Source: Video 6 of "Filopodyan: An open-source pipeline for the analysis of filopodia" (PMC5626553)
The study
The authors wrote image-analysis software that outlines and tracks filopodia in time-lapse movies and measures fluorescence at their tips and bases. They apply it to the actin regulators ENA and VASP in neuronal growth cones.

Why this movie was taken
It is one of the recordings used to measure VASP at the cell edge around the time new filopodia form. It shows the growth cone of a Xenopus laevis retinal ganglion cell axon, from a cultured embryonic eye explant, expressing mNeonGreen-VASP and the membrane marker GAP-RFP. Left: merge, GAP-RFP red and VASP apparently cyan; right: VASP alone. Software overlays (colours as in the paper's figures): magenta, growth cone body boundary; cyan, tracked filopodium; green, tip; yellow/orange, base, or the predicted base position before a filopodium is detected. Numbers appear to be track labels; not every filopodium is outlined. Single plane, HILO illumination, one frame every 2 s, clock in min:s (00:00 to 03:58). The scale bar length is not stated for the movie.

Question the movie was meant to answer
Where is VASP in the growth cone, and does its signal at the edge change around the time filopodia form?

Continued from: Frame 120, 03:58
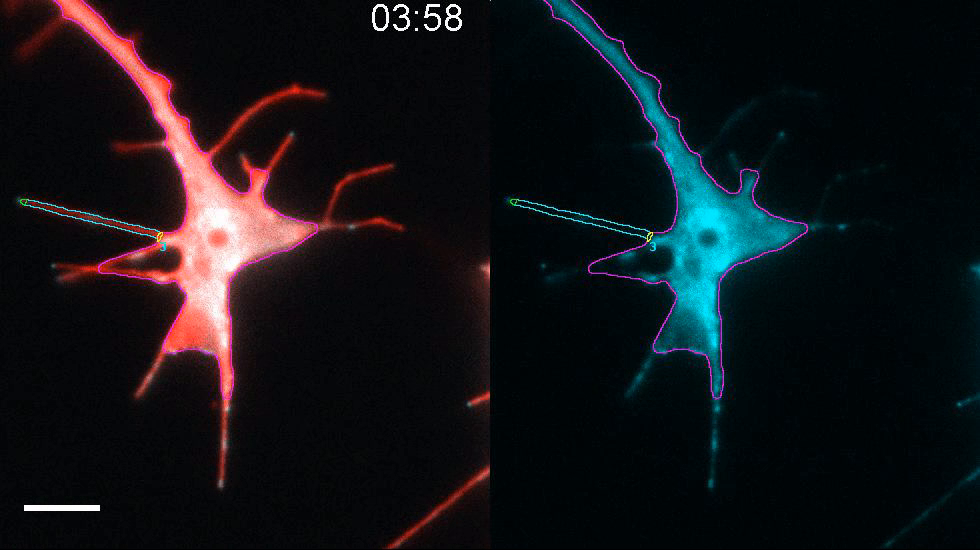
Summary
The growth cone explores by shifting actin-based protrusion among sites. Actin assembly probably pushes the membrane outward while rearward flow and contraction pull it back. VASP lines advancing veils and caps many filopodia. From 00:00 to 00:36 the front veil advances with a broken VASP row; a VASP-lined patch becomes a filopodium at 00:30, fading by 00:54. The web between the lateral filopodia also gains a VASP rim as it advances, strongest at about 00:32. From about 00:38 the front recedes, leaving the corner and leading filopodia as prongs. Protrusion then appears on the flank, where three filopodia are detected between 01:08 and 01:46. From 02:46 a side veil spreads with a beaded VASP rim and yields a filopodium, detected at 03:04; it lifts out of plane at about 03:14, collapses from 03:30, and its prong is absorbed by 03:56. From 03:32 to 03:58 the front veil rebuilds between the two prongs. Veil advance or withdrawal also covers or exposes shafts, so exposed length is not equivalent to tip growth.

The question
VASP sits at moving veil rims, at many filopodial tips and in spots along shafts; the bright body signal probably reflects thick cytoplasm. The movie answers the location part clearly and the timing part only partly. Of seven newly detected filopodia, three (00:30, 01:32, 03:04) have a clear VASP focus 2 to 8 s earlier, consistent with a role in initiation. At 01:08 the rim carries modest VASP and the cap becomes distinct with detection; at 00:14, 01:46 and 02:44 no distinct focus is seen beforehand. Other foci disperse or are absorbed (00:36 to 01:02, 02:36 to 02:42). Focus, tilt, display saturation and the drawn outlines obscure intensity changes, so whether VASP generally rises beforehand, or causes initiation, needs aligned measurements. Measurements of this kind in Xenopus retinal ganglion cells place Ena's peak about 2 s before protrusion, and arrival of Ena and VASP at filopodia precedes protrusion in a significant subset (PMC11006392).

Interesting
First, a round region in the body excludes VASP without a visible loss of membrane marker, and can be followed through most of the movie as it drifts slowly (00:00, 02:12, 03:14, 03:58). It is probably a large vesicle or organelle. The exclusion is fairly certain; identity is unknown, and bright display could hide a dip in membrane signal. Dextran uptake, organelle markers and confocal stacks could identify it.

Second, the leading filopodium grows smoothly but repeatedly snaps back (00:48 to 00:50, about 01:34, 02:04 to 02:06, 03:26 to 03:28), and each time its tip VASP spot draws out into a short streak. At the first snap a VASP focus appears on the shaft and stays nearly still, bright until about 01:24 and weaker to the end. The rest of the axon does not jump, so this is not stage movement. Tip detachment, with the focus marking an adhesion, is one guess; slow actin flow or deposited protein are others. Paxillin imaging, actin speckles and VASP photobleaching would separate these.

Third, front and flank alternate: the front withdraws as the flank grows, then the front rebuilds just as the side veil collapses (03:30 to 03:40). Regions may compete for actin or membrane tension, but one cell cannot exclude coincidence. Many cells could be tested for anticorrelated edge speeds, with local Rac photoactivation asking whether triggering one veil suppresses another.

